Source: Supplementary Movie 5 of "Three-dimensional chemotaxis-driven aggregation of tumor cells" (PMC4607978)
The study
The authors embed human cancer cell lines in a basement membrane extract gel (Matrigel), follow them by time-lapse microscopy for days to weeks, and use image analysis and a mathematical model to describe how the cells grow, move and are arranged in the gel. Several prostate lines and one breast line are compared.

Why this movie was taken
It shows the breast cancer line, MDA-MB-231, which the authors describe as invasive and metastatic, handled in the same way as the prostate lines. Cells were detached from culture plates, resuspended as a single-cell suspension in Matrigel and placed under the microscope. Imaging is transmitted light (inverted bright-field), in greyscale, with no fluorescent marker; no drug or genetic treatment is mentioned. There is a single panel. The printed clock counts days, from day 00 to day 11, in 12 frames, so about one frame per day. Scale bar 1 mm. The seeding density of this movie is not stated.

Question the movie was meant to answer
What happens over several days to the size, shape, position and arrangement of MDA-MB-231 cells seeded singly in a 3D gel?

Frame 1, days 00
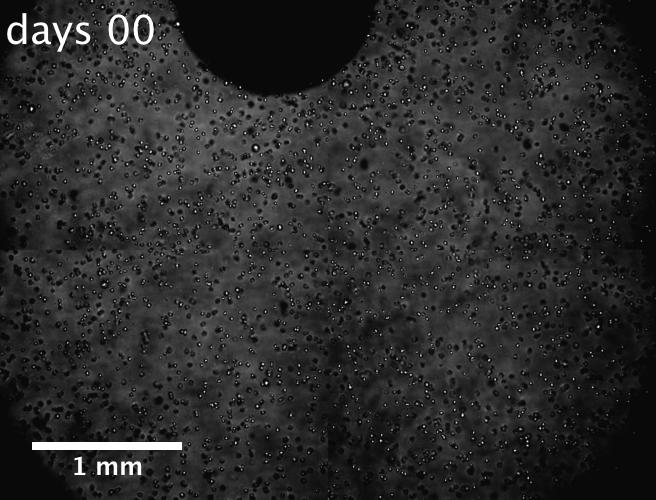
The cells are MDA-MB-231, a human breast cancer line, just dispersed through a gel of laminin, collagen IV and other basement membrane proteins, and they are still round and mostly separate. Detachment has stripped away their old adhesions, so they have no spread shape yet: nearly all are compact dots, a few tens of micrometres across at most, with no processes. They lie scattered in no obvious pattern, some in pairs or small groups that may be true contacts or cells overlapping at different depths. Bright-centred and dark dots probably differ in depth of focus rather than in cell state.

From other work, this line is mesenchymal-like, with little or no E-cadherin, abundant vimentin, and mutant KRAS and BRAF driving proliferation. Such cells grip matrix through integrins, extend actin-rich protrusions, pull with actomyosin and can degrade matrix with proteases. Their cell–cell adhesion is weak, but it need not be absent.

The experiment asks what they do with that machinery: divide in place into clonal clusters, disperse singly, or migrate together and join into multicellular structures. Matrix remodelling could also let cells pull on distant neighbours. Daily frames will show net outcomes, but not individual tracks, and a single frame cannot show viability or motility.

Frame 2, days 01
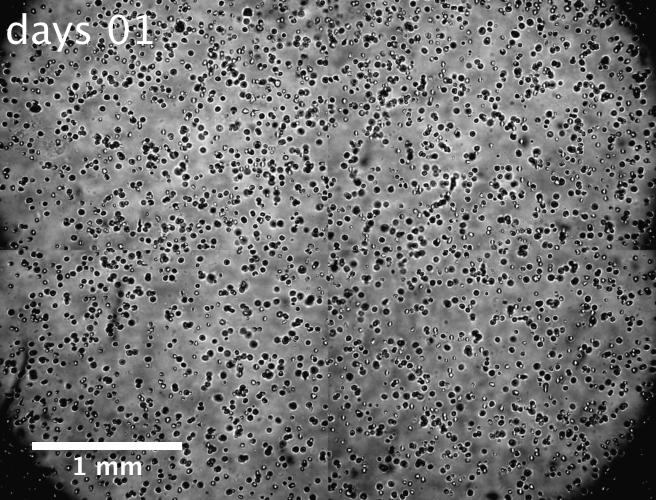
After a day in the gel, the MDA-MB-231 cells have not visibly built anything together. Most are still rounded single cells or touching pairs and short groups scattered throughout the matrix, with no connected strands or large aggregates. A few bodies look elongated or irregular, which could be early spreading or simply neighbouring cells overlapping in depth, since no protrusions can be resolved.

The cells look larger and darker, but focus and illumination changed too, so this is not reliable evidence of growth. Some pairs may be daughters of a first division, because other work puts this line's doubling time at roughly one to two days. Others could be chance neighbours or cells that met by moving, and daily sampling cannot separate these.

Underneath, the cells are probably re-forming integrin contacts with laminin and collagen and rebuilding their actin cytoskeleton after detachment. Persistent roundness suggests that spreading or invasion is slow, confined to few cells, or too fine to see here; it does not show that they are immobile.

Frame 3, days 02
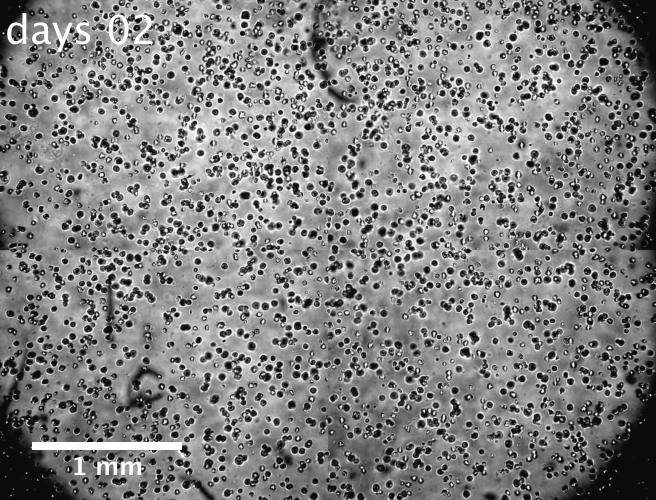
Most MDA-MB-231 cells are still holding their places in the gel while their round bodies begin to enlarge. Across the whole field, about half of the isolated round bodies from day 01 reappear within a cell width of their old sites, roughly ten times the chance rate, once a shift of about 20 µm common to all of them is removed as stage or gel drift. The remaining displacement is typically only 5–6 µm, although cells could have wandered and returned between daily frames.

Bodies matched one to one are about 8% wider than the day before, roughly a quarter more volume if they are spheres, and some groups look fuller or more lobed. Growth and division in place would produce this, with daughters held side by side by the surrounding matrix. Focus and contrast also changed, so a single day's gain is weak evidence and the share due to division is unknown. No connected cell network has formed; the blurred dark curves are far longer than a cell and are more likely fibres or gel creases.

The matrix probably still confines the cells while they build integrin grip and any proteolytic capacity. For a line known as invasive, this suggests a slow start, though fine protrusions would go unseen.

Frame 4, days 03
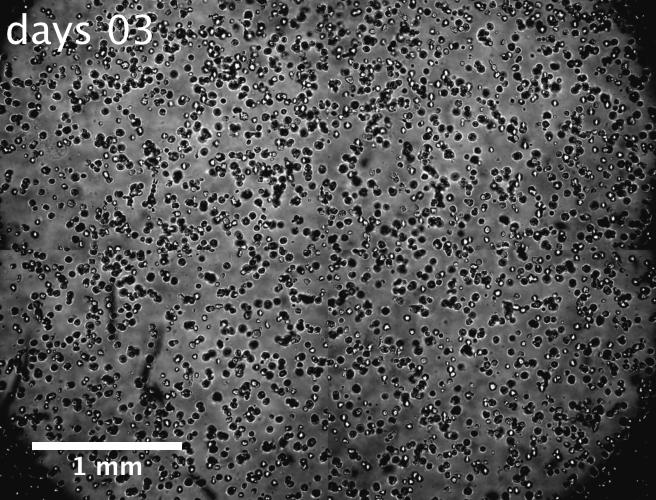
The round MDA-MB-231 bodies are now clearly growing in place. Those that can be matched with day 02 are about 12% wider, most of them have enlarged, and since day 01 the typical width has risen from about 35 to 44 µm, defocus halo included. That is about a fifth in diameter, or nearly double the volume of a sphere, which fits about one round of division in two days plus cell growth. Defocus inflates the absolute sizes, but a second day of enlargement in the same direction makes focus a poor sole explanation. Many of these bodies are probably small clonal groups rather than single cells.

Sites are kept: after shared drift is removed, matched bodies have moved only about 5 µm. Near the middle of the field, however, several loose rows and clumps look darker, more irregular and in places elongated. Enlarging neighbours would close gaps by themselves; short-range crawling or mutual pulling through the matrix could add to it, and daily frames cannot apportion them. Dimmer illumination also exaggerates merged outlines. There is no connected network and no field-wide dispersal.

The long blurred hook seen on day 02 has straightened without a matching rearrangement of nearby cells, so a loose fibre at another depth now seems likelier than a fixed gel crease.

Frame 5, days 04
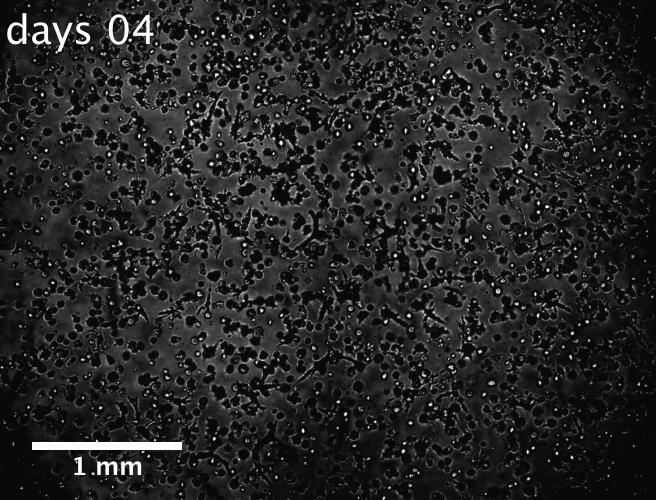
Many MDA-MB-231 cells have now left the rounded state and begun extending through the gel, making this the first clear change in behaviour. Spindle-shaped bodies and thin, straight processes, some about 100 µm or longer, lie among the round cells. Spiky clusters and a few branched strands, including a Y-shaped one near mid-field, span several cell widths and are probably multicellular. Dimmer light can merge dark outlines, but it would not create these processes.

The cells seem to extend largely from where they sat. Recognisable day 03 pairs and rows persist beside new spindles, and about two-fifths of the bodies still round and isolated lie within a cell width of a day 03 site, far above chance. Matched round bodies are again about a tenth wider, so some merging into irregular groups can come from growth as well as from gathering.

Actin-driven protrusion, gripping the matrix through integrins, probably extends the cells, while actomyosin pulling and local proteolysis open paths. The delay could reflect time needed to soften the matrix or build up secreted signals. Other tumorigenic lines in the same kind of gel also multiply in place for about 95 hours before probing their surroundings (PMC4366230). Alternatively, some cells may have reached a stiff surface beneath the gel and spread there. Many cells remain round, so the switch is not synchronous.

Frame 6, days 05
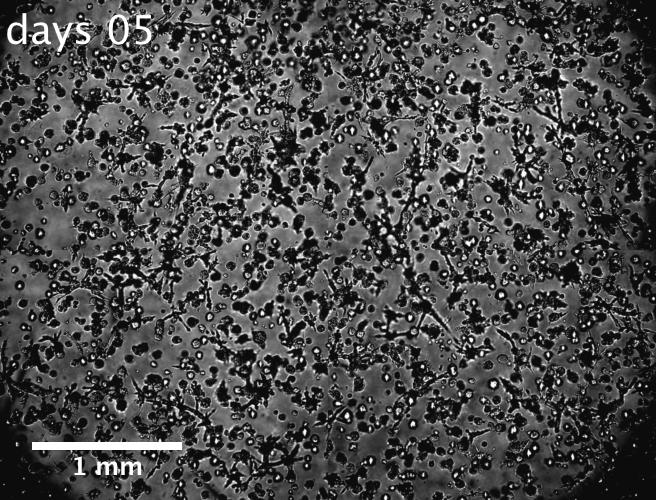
The MDA-MB-231 cells are moving from scattered spreading toward multicellular assembly. Spiky clusters are now more numerous, and strands several hundred micrometres long run between some of them. Right of mid-field, a chain of bodies and straight processes passes through a large irregular cluster, spanning roughly a millimetre, though overlap in depth may fill some gaps. Illumination is brighter than on day 04, so dimness alone did not create these merged outlines.

The cell-poor patches beside the clusters are mostly not newly emptied. Only about 5–8% of their area held cells on days 01–03, against roughly 20–27% expected by chance, so they are largely gaps left over from seeding. Wholesale draining of the surroundings is therefore not shown. The clusters probably formed from growth, protrusion and short-range joining of cells already close together. The day 04 Y-shaped strand is no longer recognisable at its site, which fits rapid remodelling, but a changed focal plane could also hide it.

Contractile clusters may pull the gel into taut, aligned tracks that guide protrusions and cells toward neighbours, with proteolysis easing passage. Chemical attraction or chance encounters could contribute too. Many cells remain round, so recruitment is partial, and spreading on a surface beneath the gel is still not excluded.

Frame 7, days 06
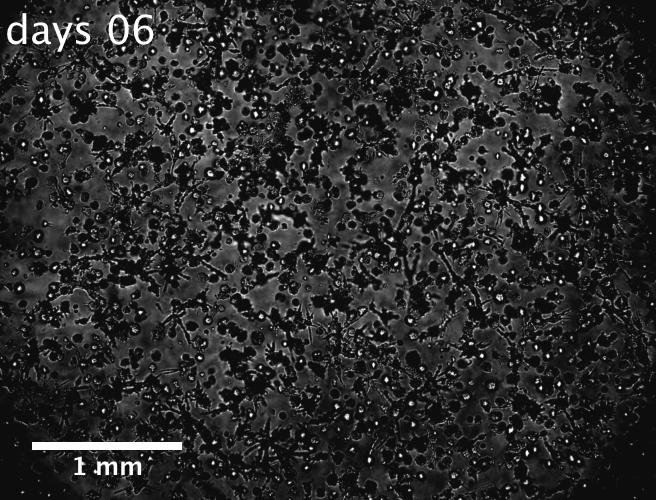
The MDA-MB-231 cells are remodelling their assemblies rather than steadily extending one network. The millimetre-long chain right of mid-field is no longer continuous: a strand persists above its former large cluster, but that cluster is much less massive and only separate strands remain below it. Cells may have moved on or the links may have been transient, though altered focus and dimmer light could hide some of them.

Other groups keep their sites while changing shape. At left mid-field, a loose spiky group now forms a clearer star with radiating processes, whereas at upper right a compact body nearly 200 µm across lies where a branched strand stood. Protrusions probably probe and pull on the matrix around a star, and contraction may draw strands into compact clumps; chance arrival and division could also enlarge them.

Many cells are still round, whether dormant, dividing, dying or weakly anchored. Weak cell–cell adhesion would allow this mixture of joining and release.

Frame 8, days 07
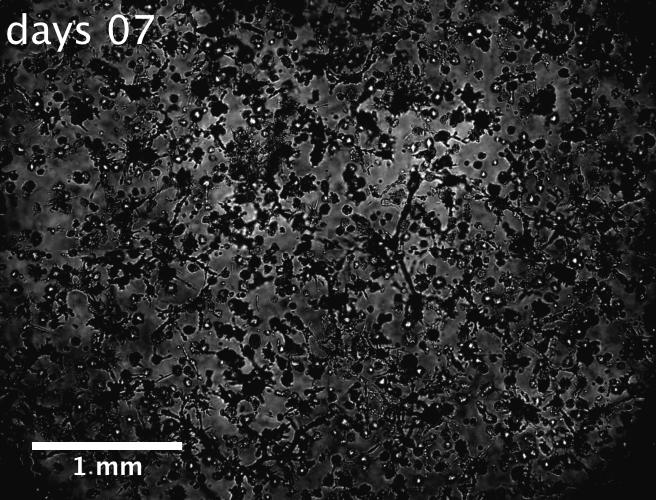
Some MDA-MB-231 assemblies are now consolidating into cables between clusters. Right of mid-field, the strand that persisted on day 06 has become a smoother, better-defined cord running from a swollen upper end into a larger irregular hub. Below the hub, a forked strand has become a single straight one reaching another cluster, so the linked structure spans nearly a millimetre. The earlier chain has thus been partly kept and remodelled rather than dismantled. A parallel strand to its right is no longer recognisable, through retraction, merging or loss of focus.

Straight, taut-looking cords between massive nodes fit actomyosin pulling from both ends along aligned matrix, with cells probably crawling along the same track into the hub. In other tumorigenic lines in Matrigel, protruding cells from two aggregates meet, build a thick cabled bridge and contract it (PMC4366230). Division could also add mass here, and tension is not measured.

Elsewhere, the compact upper-right clump stays in place, while an upper-left clump now bears radiating processes, so compaction need not end protrusion. Many round cells remain unrecruited.

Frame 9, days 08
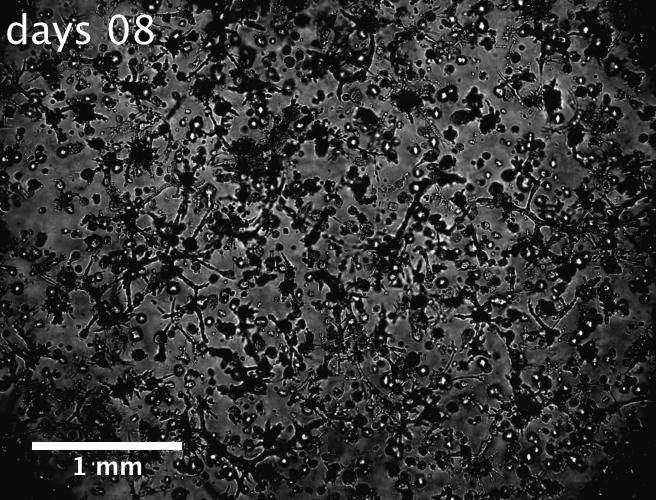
The MDA-MB-231 assemblies keep some links for days while rebuilding others. Right of mid-field, the cord above the hub persists, and its upper end now merges into a thick arm bending sideways. The straight strand below the hub is no longer distinct; blurred streaks lie there, so it may have detached, been drawn in or left the focal plane. Farther right, a ragged diagonal chain of bodies has given way to a smoother branched cord, repeating day 07's consolidation at a second site.

Cells probably crawl along and pull on shared matrix tracks, which would smooth loose chains into cords. A junction with several arms suggests pulling from several directions, though force is not measured.

At left mid-field, radiating processes and short strands now join more neighbouring clusters, though brighter, sharper imaging helps reveal them. The compact upper-right clump holds its place, so large aggregates may act as anchors. Many round cells remain apart, so recruitment is still incomplete.

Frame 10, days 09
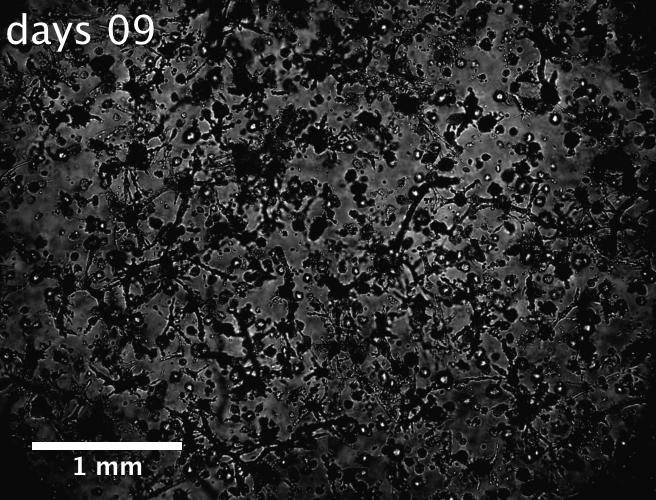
The MDA-MB-231 clusters are now redirecting their processes into links with neighbours. In the upper left, one spiky cluster has lost most of its short halo and become a smoother, compact body, with a fan of near-parallel strands running toward the group below. Beside it, the beaded strand beneath a star-shaped cluster has become a thick cord reaching the next mass. This is a third site of the consolidation noted on days 07 and 08, although dimmer light may exaggerate its thickness.

Protrusions that meet aligned, tense matrix or another cluster are probably stabilised while unsupported ones retract. Cells could then crawl along the survivors and thicken them, with division contributing.

The upper-right clump now bears a thick arm toward the cluster above, where only a thin line was visible before, so an anchor can still acquire links. The cord above the central hub and its bent arm persist, suggesting that established cables turn over more slowly than fine processes. Many round cells remain unrecruited.

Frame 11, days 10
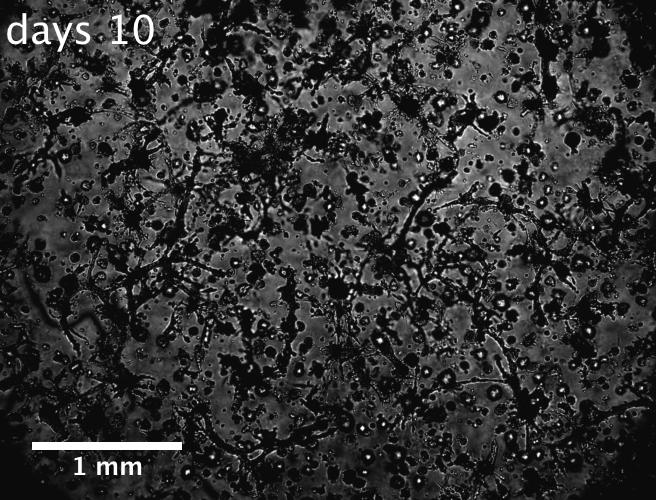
The MDA-MB-231 cables are still being rerouted as they join more clusters. Above the central hub the main cord persists, but its bent arm now points up toward a chain of clumps leading to a many-armed cluster, with some gaps. A rounded clump nearby keeps its place, so shared drift does not explain this. The cord probably swung as cells pulled on new contacts, or lost one arm and grew another.

To its right, the branched cord now continues into a tapered, spiky mass. At left, a chain of thickened segments spans about a millimetre.

The compact upper-right clump has narrowed into line with its thickened arm, leaving a separate spiky body beside it. Cells probably moved along the arm, so day 08's "anchor" is itself deformable. The upper-left cluster has lost most of day 09's fan and sprouted side processes, so those links were not all stabilised, although focus also changed. Many round cells remain apart.

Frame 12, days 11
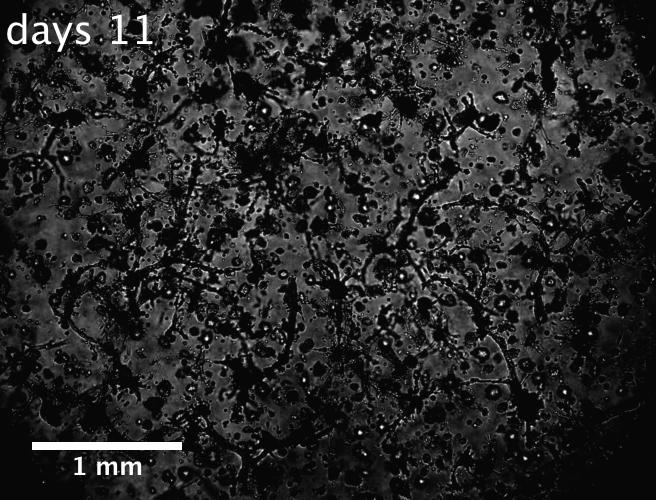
The MDA-MB-231 cells are still consolidating chains into cables on the last day, but the assembly as a whole is changing more slowly. The arrangement resembles the previous day's more closely than at any time since spreading began (pattern correlation about 0.6, against about 0.4 on days 04–08). This fits larger, better-anchored structures, although the bulk of large clumps also makes patterns look steadier.

Below the central hub, an irregular clump has drawn out into a nearly continuous cord, joining a strand already present on day 10 to reach the large cluster at lower right, a path of over 1 mm. That cluster keeps its side strand but loses the short spike alongside. In the lower middle, a beaded chain has become a smooth, curved cord bending into the neighbouring cluster. Cells probably crawled along aligned matrix while actomyosin pulling straightened the chain, with division adding mass. Consolidation is not uniform: the tapered mass to the right has lost its pointed tip while its downward arm thickened, and the chain at left is fainter, although the field is darker.

Overall, round bodies enlarged in place over days 01–03, then cells spread and assembled into a remodelling, incomplete network. Many remain round and unrecruited. Whether contact, tension or secreted signals guide the joining remains untested here.

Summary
MDA-MB-231 cells start as dispersed, detached single cells that must rebuild their grip on the basement membrane gel. The day 00 view barely matches day 01, with changed focus and perhaps a shifting gel, so that first day cannot be tracked. From day 01 to day 03 round bodies keep their sites, moving only about 5 µm a day beyond shared drift, and grow: matched bodies widen by about a fifth, from roughly 35 to 44 µm with defocus halo, so many are probably small clonal groups. By day 04 many cells have put out spindle bodies and thin processes, often beside neighbours that have not moved. On days 05–06 spiky clusters and strands spread between them, with links forming and disappearing. From days 07 to 11 some loose chains become smoother cords between massive nodes. The cord above the central hub lasts for days while its arms are rerouted, and by day 11 another runs for over 1 mm below the hub. Day-to-day turnover slows from about day 08. Probably integrin-based grip, actomyosin pulling, matrix alignment and local proteolysis drive this, with division adding mass; none was measured. Many rounded bodies remain outside the network at the end.

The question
Singly seeded MDA-MB-231 cells do not remain isolated, nor simply grow into smooth round colonies. They change from scattered, enlarging round bodies (days 00–03) to protrusive cells and spiky clusters (days 04–06), then to an incomplete, remodelling network of clusters and cords (days 07–11). Assemblies grow from tens of micrometres to linked structures around a millimetre long. The cell-poor gaps among the early clusters were mostly present from seeding, so they do not show that cells were drained into clusters. The prostate lines filmed in the same way differ: DU145 and LNCaP mostly form rounded colonies without a cord network through day 16, and PC3 colonies are mostly rounded on day 08 and many are spiky by day 12. PC3 and LNCaP were seeded roughly four or more times more sparsely, however, so line and density are not separated. The movie answers shape and arrangement clearly at the population level, best seen by comparing days 03, 06, 08 and 11. It answers size well only for early round bodies, and position only while they can be matched: later, daily sampling loses tracks, focus varies, and one projected view cannot separate division from recruitment or gel culture from spreading beneath it.

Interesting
The switch to protrusion comes after about three days of growth in place. It could require matrix softening, accumulated secreted signals, a critical local density or contact with the stiff base. Other tumorigenic lines in Matrigel multiply in place for about 95 hours, then send out probing cells and contractile cables; an antibody to β1 integrin blocked their joining but not their multiplication (PMC4366230). I am fairly sure of the delay here but not its cause. Confocal z-stacks, matched seeding densities across lines, conditioned medium, integrin-blocking antibody and protease inhibitors would separate these.

Thick cords outlast fine processes: the cord above the hub persists through day 11, while the upper-left fan of day 09 was mostly gone a day later. Tension along aligned matrix may stabilise cords. Confidence is moderate, because focus can hide thin strands. Bead tracking, matrix imaging, laser cutting and myosin inhibition would test it.

Many bodies remain round beside the network on day 11. They may be clonal colonies, dormant or dying cells, or cells at a depth with different support. Their presence is clear; their state is unknown. Nuclear labelling with lineage tracking, viability and proliferation markers, and depth-resolved imaging would tell.

